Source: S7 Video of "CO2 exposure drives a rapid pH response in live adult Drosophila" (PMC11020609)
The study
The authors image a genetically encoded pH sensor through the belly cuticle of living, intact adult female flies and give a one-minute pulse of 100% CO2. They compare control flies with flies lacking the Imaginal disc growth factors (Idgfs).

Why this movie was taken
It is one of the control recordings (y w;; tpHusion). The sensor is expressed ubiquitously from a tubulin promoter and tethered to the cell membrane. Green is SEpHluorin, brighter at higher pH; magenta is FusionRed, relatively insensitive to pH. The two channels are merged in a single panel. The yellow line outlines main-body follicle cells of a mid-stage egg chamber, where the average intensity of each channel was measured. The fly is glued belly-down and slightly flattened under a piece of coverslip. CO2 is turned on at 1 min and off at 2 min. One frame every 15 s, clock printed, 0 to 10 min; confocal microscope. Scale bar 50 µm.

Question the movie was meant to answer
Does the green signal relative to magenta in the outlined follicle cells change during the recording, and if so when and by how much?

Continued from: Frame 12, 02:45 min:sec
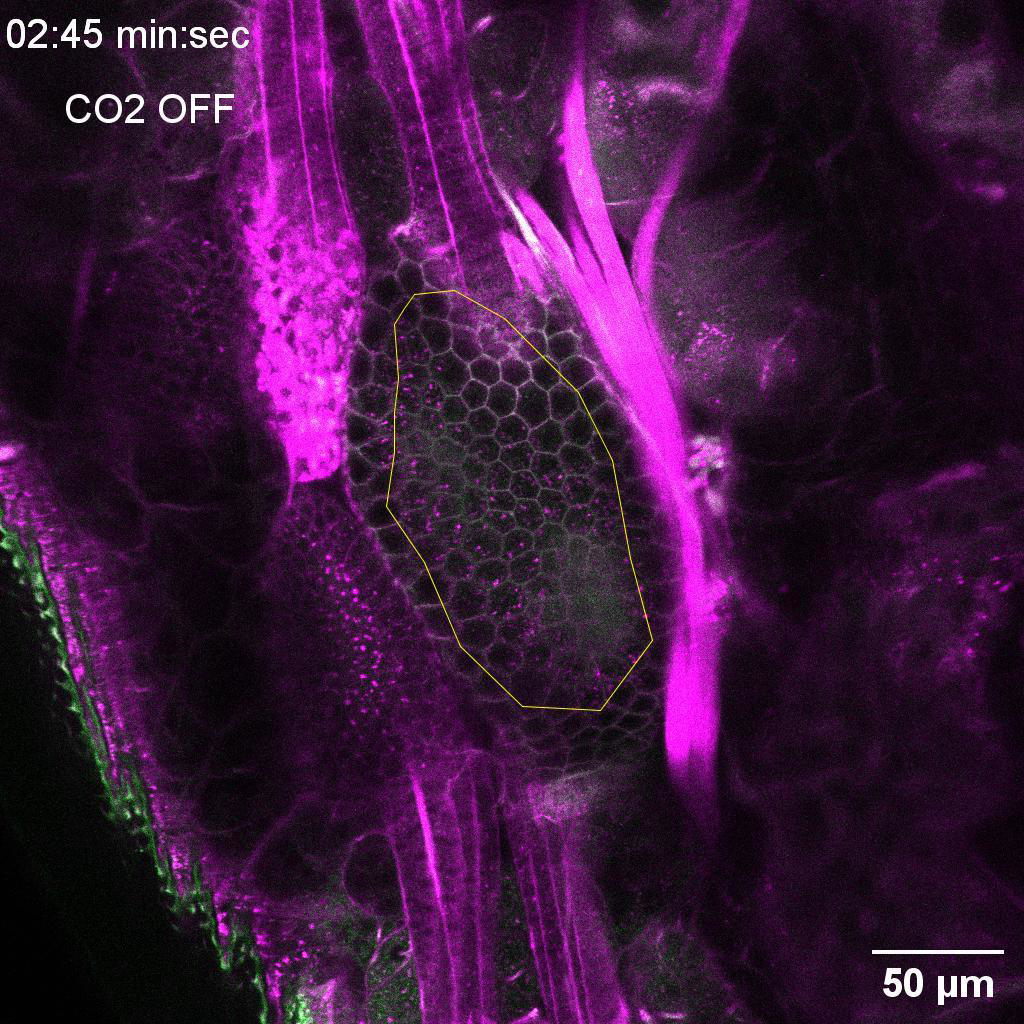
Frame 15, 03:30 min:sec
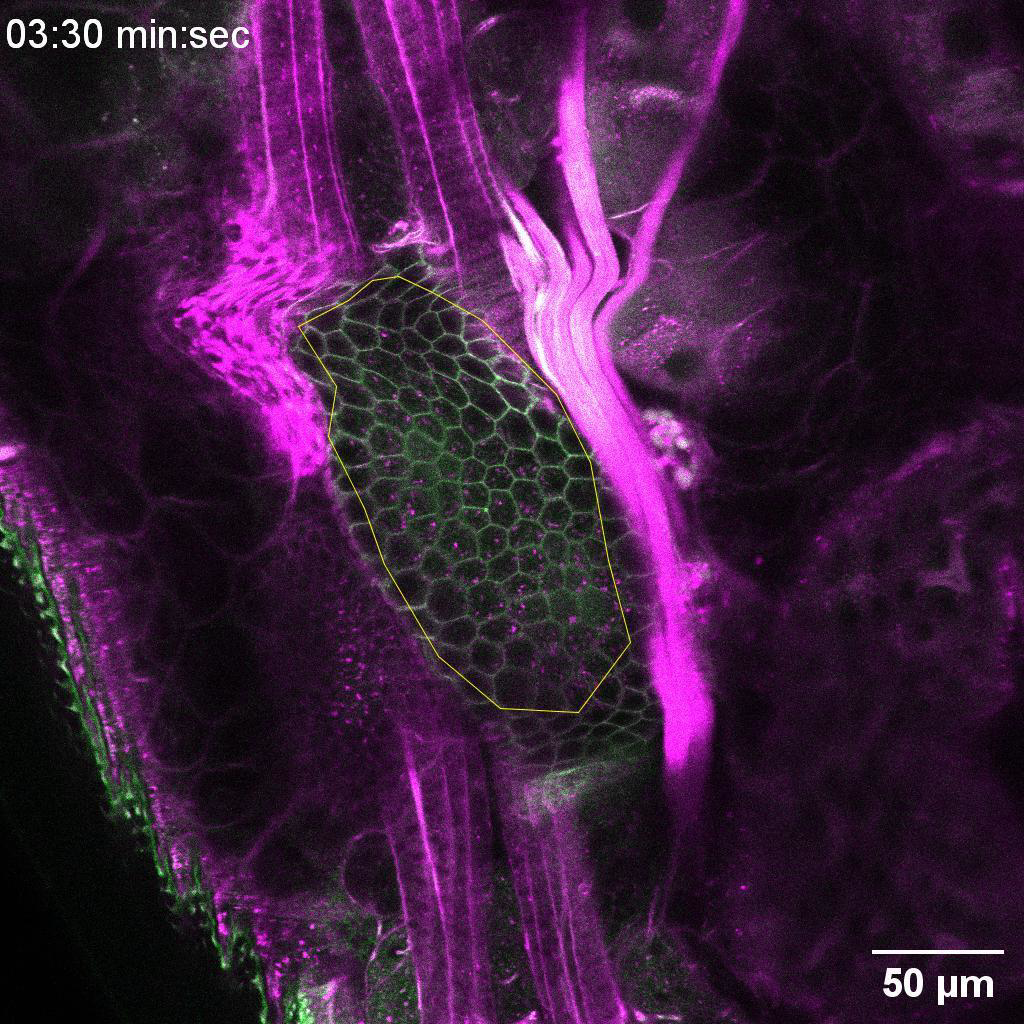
The follicle cells have restored much of their alkalinity within 90 s of the gas ending. SEpHluorin climbs steadily against FusionRed along their membranes, from about half its baseline balance at 02:45 to about three quarters now, or roughly two thirds of what was lost. Focus alone should not change that balance, so protons are probably still being consumed as CO2 leaves, with acid extrusion possibly contributing. The lower flank and far end remain more balanced, as they did at rest, so that regional difference is no evidence of slower recovery. The fibrous band is recovering too: its SEpHluorin was well behind at 03:15 but has regained about half of its loss in the upper strands and a third lower down.

After only slight drift until 03:15, the abdominal contents shift abruptly: the chamber moves, its upper cells look slanted, the perforated tissue bulges and streaks, and the band kinks beside them. These distortions lie at the same level, so scan-time motion probably contributes. Baseline-sized movement suggests that muscle has regained strong contraction as CO2 clears; the earlier post-gas shifts were milder.

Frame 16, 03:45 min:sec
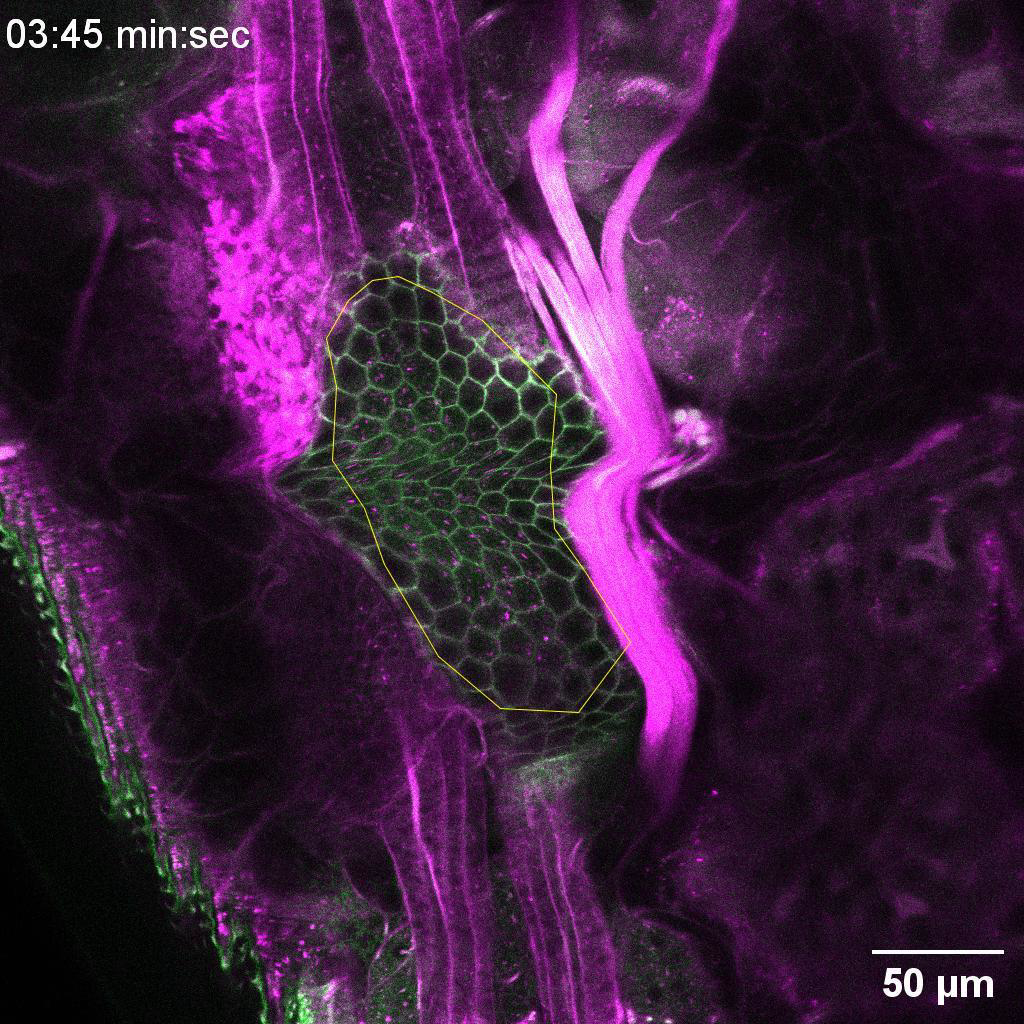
The follicle cells keep regaining alkalinity at a slightly slower pace. SEpHluorin gains modestly over FusionRed, bringing back about three quarters of the lost balance, and the outlines of cells in the upper and middle sheet are more clearly SEpHluorin-dominated. The lower cells also shift that way but stay more balanced, as they were at rest, where the curved sheet leaves focus. Most of the acid load has probably been cleared, by CO2 loss with or without acid extrusion. The fibrous band recovers alongside, most clearly in its lower part, where SEpHluorin rises in this step although FusionRed still dominates, as it did before the gas.

Strong movement continues. Upper cells that looked slanted are regular polygons again, while a mid-chamber row is now sheared into thin slivers. The chamber flank juts out and the band kinks at that same level, so a jerk during the scan explains this better than cell-shape change. A second large displacement in successive frames strengthens the case that muscle has regained forceful contraction.

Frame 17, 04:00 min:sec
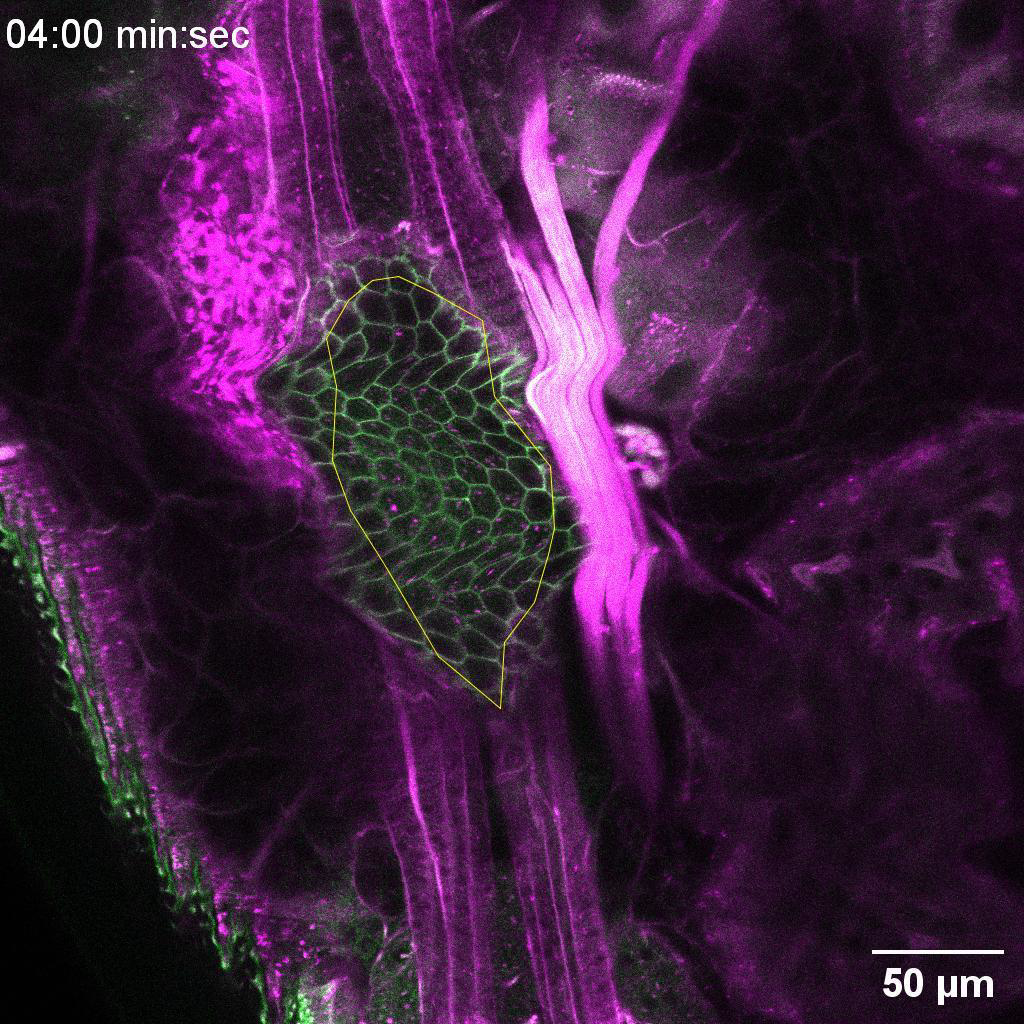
The follicle cells continue to recover, with a smaller gain than in earlier steps: more than four fifths of the lost SEpHluorin-to-FusionRed balance is now back. SEpHluorin dominates over FusionRed along membranes through most of the sheet, and only the far-end cells stay nearer balance, where the curved sheet probably leaves focus. A slowing approach is expected once most excess CO2 has gone, but the cells are not fully back to baseline.

The fibrous band gains as well: its paler, more balanced signal spreads from a few upper strands across much of its upper half. The lower part remains FusionRed-dominated, but it was so before the gas, and its SEpHluorin is also rising.

Muscle-driven movement continues, and the exposed epithelium is short and compact again, much as in some baseline frames. The slivered mid-chamber cells have become polygons, while slanted rows now lie above and below them, level with distortions in the band. This supports jerks during the scan, perhaps two in this one, over cell rearrangement.

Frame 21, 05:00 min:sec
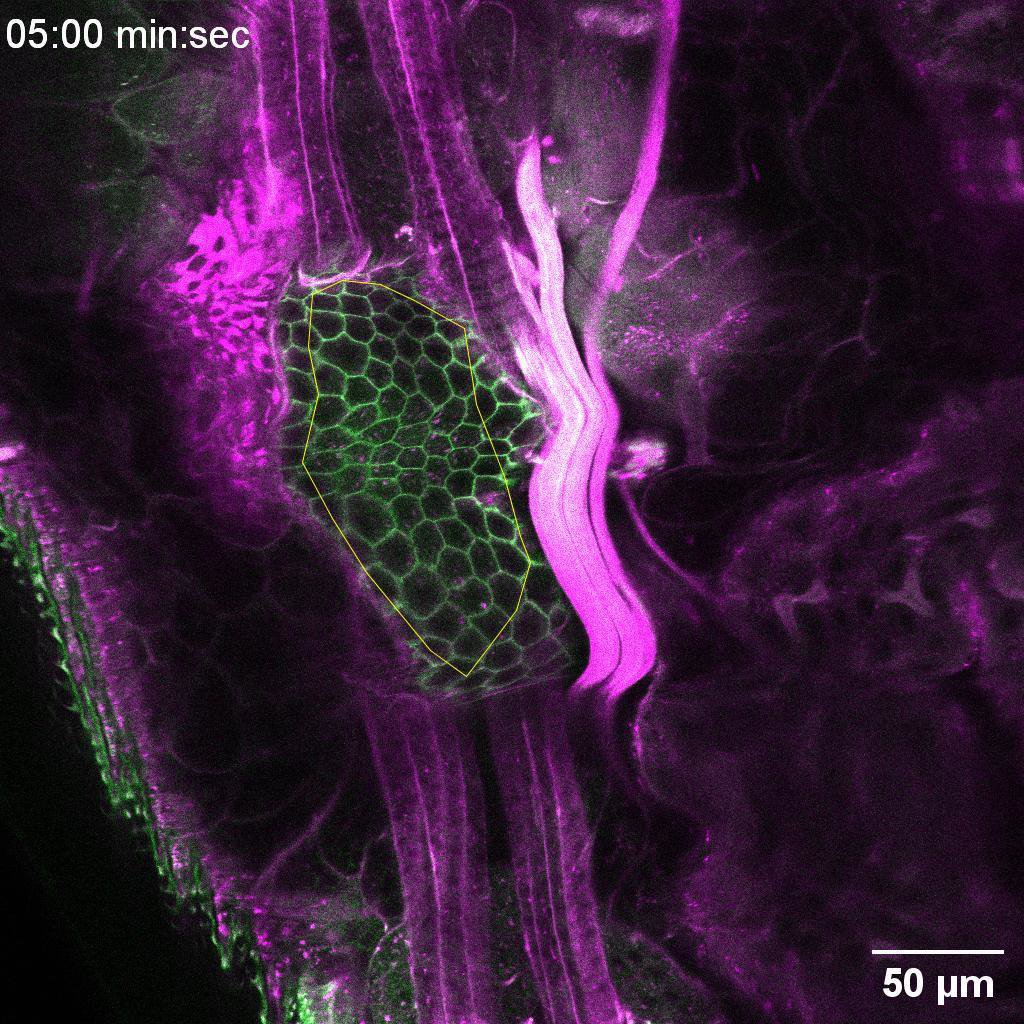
The follicle cells regain their baseline balance by about 05:00, three minutes after the gas ended, through small further gains at each step. SEpHluorin dominates over FusionRed along membranes across the sheet. Its absolute level is still about 15% below rest, while FusionRed has faded slightly, so the match may flatter the recovery. The far-end cells that lagged at 04:00 now share this balance as their outlines come into clearer view, which favours tilt or focus over slower local recovery. Acid extrusion during the pulse could leave cells more alkaline than at rest once CO2 leaves, but no overshoot shows here.

The fibrous band recovers along its whole length: SEpHluorin keeps rising in both its paler upper part and its FusionRed-dominated lower part, approaching the gradient it had at rest.

Muscle-driven movement continues. Slanted rows at 04:00 become mostly regular polygons by 04:30, then mid-chamber cells look flattened at 05:00 while the band bends into broad waves. Fine strands now arch over the chamber's upper pole, perhaps ovarian sheath folded or brought into focus by this movement.

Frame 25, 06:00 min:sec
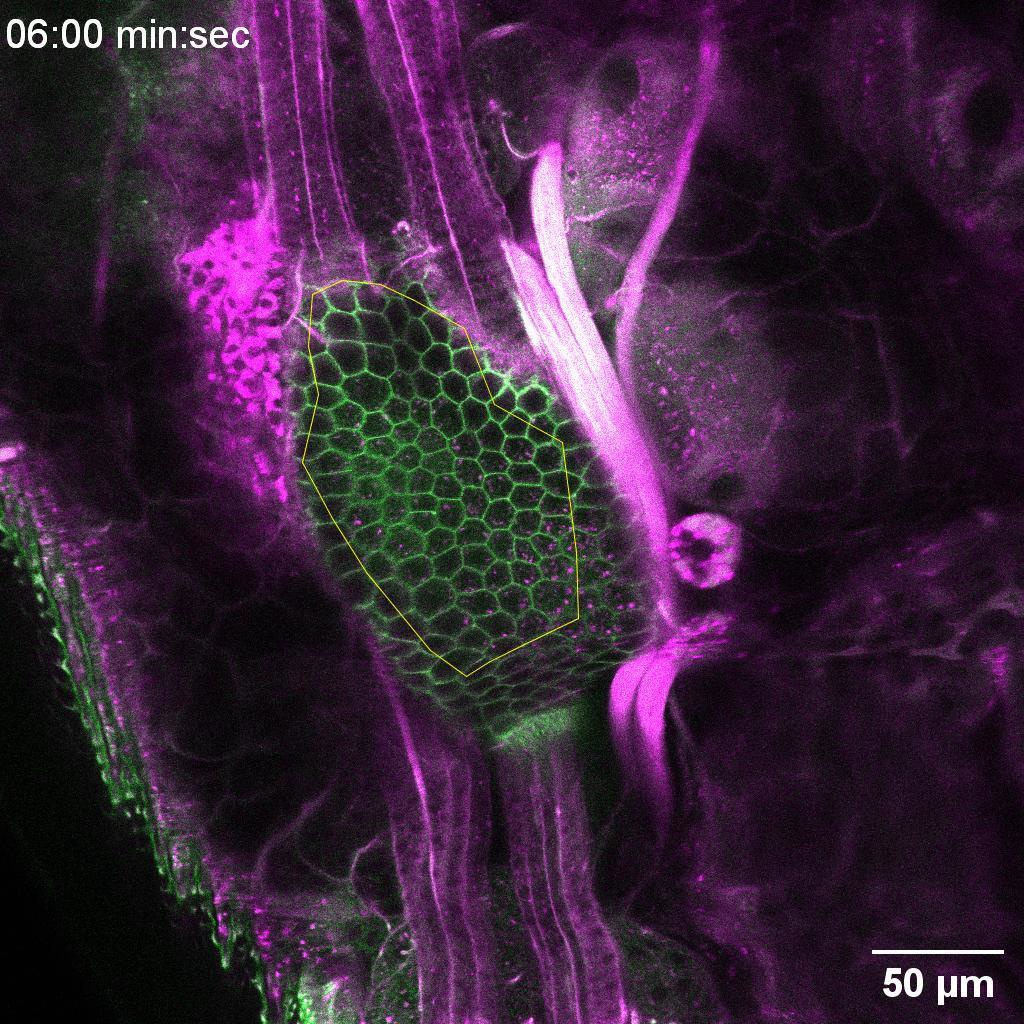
The follicle cells settle at their recovered pH: SEpHluorin climbs the last few percent and by 06:00 is within about 6% of its resting level, with no second acidification. Its balance against FusionRed now sits slightly above baseline, but only because FusionRed has dimmed. That dimming also occurs in the stationary body wall, so it is probably bleaching rather than an alkaline overshoot. Four minutes after the gas ended, CO2 loss and acid extrusion have probably reached a steady state. The fibrous band, pale above and FusionRed-dominated below, is also close to its balance before the gas.

The chamber shifts modestly until 05:45, then exposes a much broader sheet of regular polygons by 06:00 while the band's upper stretch pulls straight. The outline now takes in extra cells, so the measured population changes. FusionRed-rich puncta on the band side probably lie at a newly sectioned depth and need not be new acidic compartments.

The striped body-wall muscles above and below the chamber move little in this interval, as expected if anchored to cuticle; visceral muscle is thus the likelier driver. The profile beside the wavy band becomes a closed ring, supporting a tubular organ cut across.

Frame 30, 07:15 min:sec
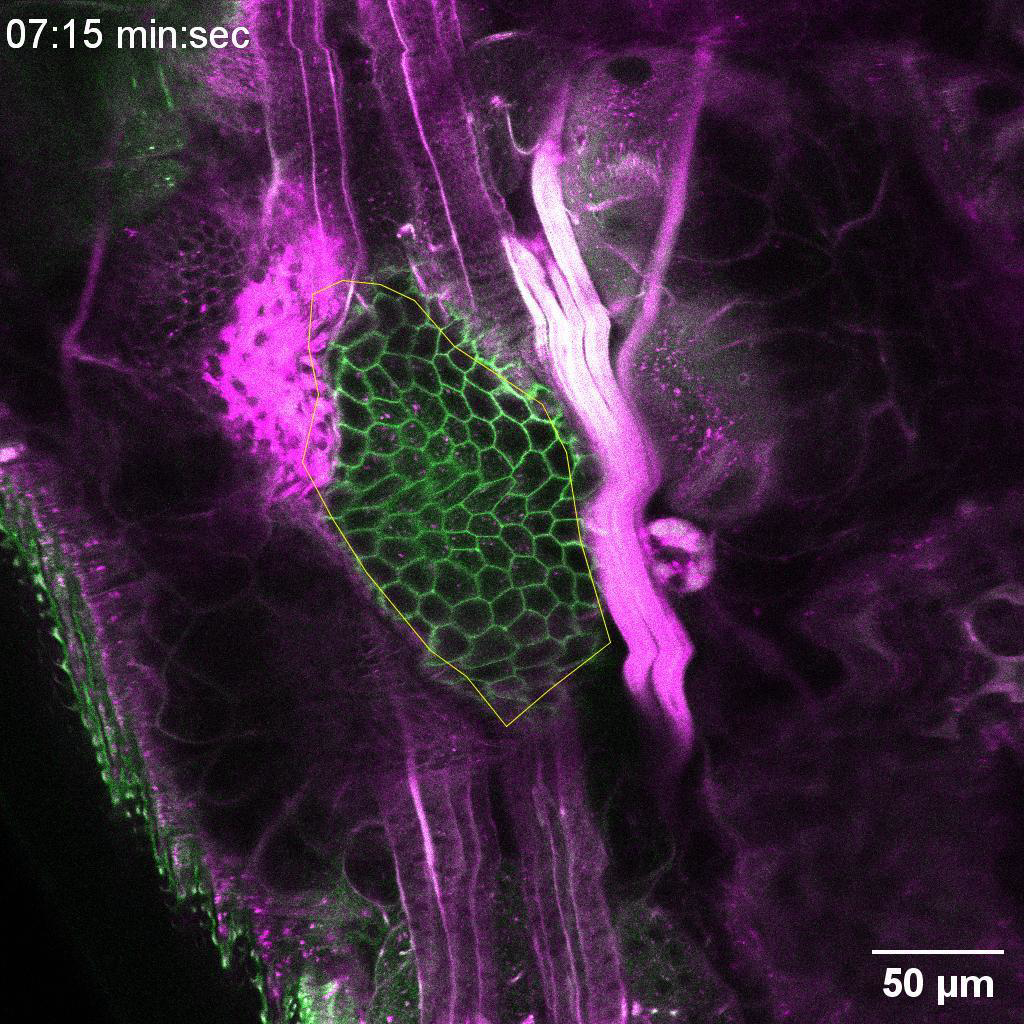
The follicle cells stay alkaline. SEpHluorin holds within a few percent of its resting level along their membranes, with no second shift more than five minutes after the gas ended. The acid load was therefore transient. The balance against FusionRed remains somewhat above baseline, which general fading of FusionRed can explain.

Muscle-driven movement remains strong. Mid-chamber cells bow into arcs at 06:15, form regular polygons at 06:30, and are flattened again at 06:45 beside a sharp kink in the band. Such rapid reversals fit jerks during the scan, not epithelial remodelling. The FusionRed-rich puncta on the band side mostly disappear as the chamber shifts, supporting a change in sectioned depth.

By 07:15 the perforated tissue, possibly fat body with unlabelled lipid droplets, presses over the upper flank and enters the outline, where its FusionRed could mimic acidification in the average. The striped muscles below the chamber shift at 06:30, and those above it kink together at one level at 07:15, so the body wall itself now jerks and body-wall muscle may contribute to the movement.

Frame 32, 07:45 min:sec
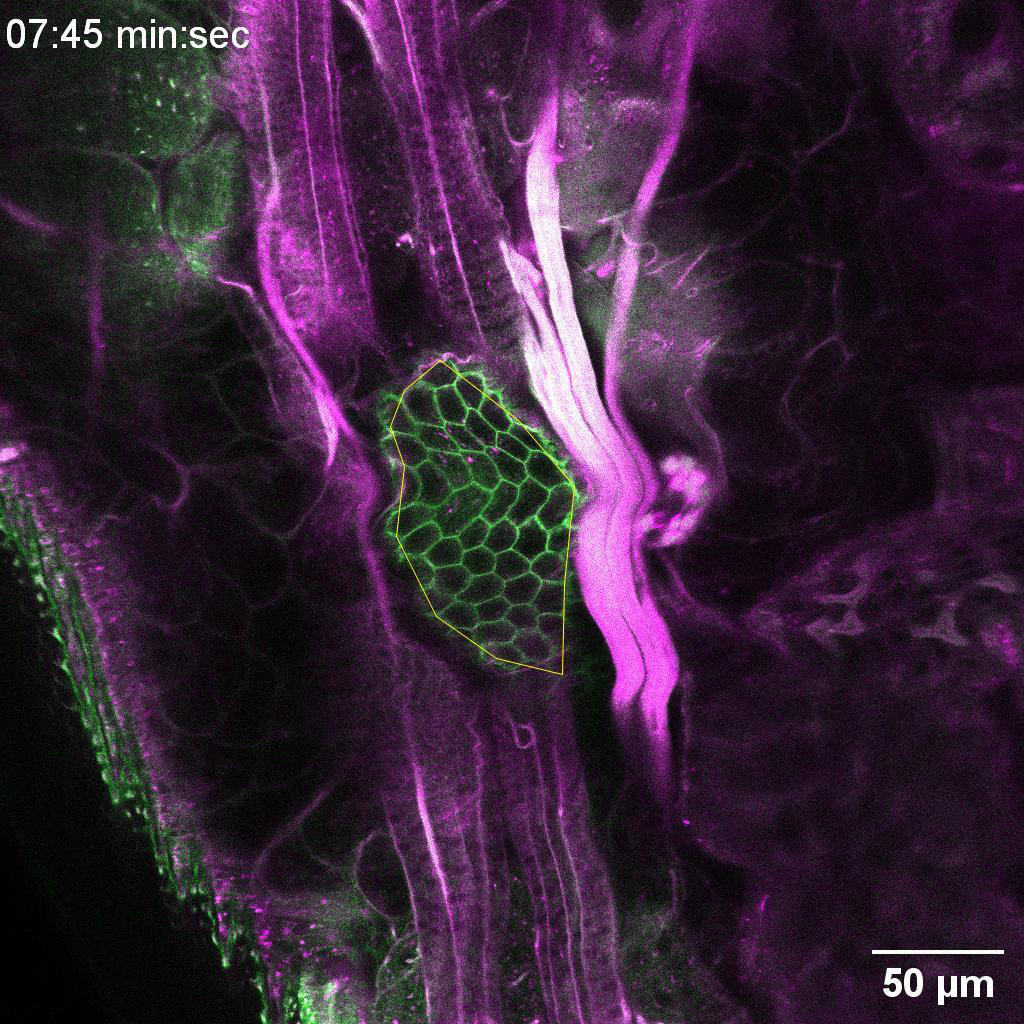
The follicle cells remain on their alkaline plateau while the abdominal organs shift substantially around them. SEpHluorin dominates over FusionRed along their membranes at 07:30 and 07:45, with no clear change in balance by eye.

The exposed epithelium shortens as its lower end draws up at 07:30, then narrows to a much smaller patch by 07:45. Cells cannot leave a sheet this quickly, so muscle-driven displacement has probably tilted or lowered the chamber, leaving a smaller cap in focus. The slanted lower cells at 07:30 give way to mostly regular polygons, again favouring scan-time motion over remodelling.

The perforated tissue still overlaps the outline at 07:30 but has left the chamber's flank by 07:45, where a slender FusionRed-rich strand now runs. Large rounded profiles with diffuse SEpHluorin appear farther out, perhaps another organ brought into focus. With that FusionRed-rich neighbour gone, the outlined average should represent follicle cells better, though it samples fewer of them.

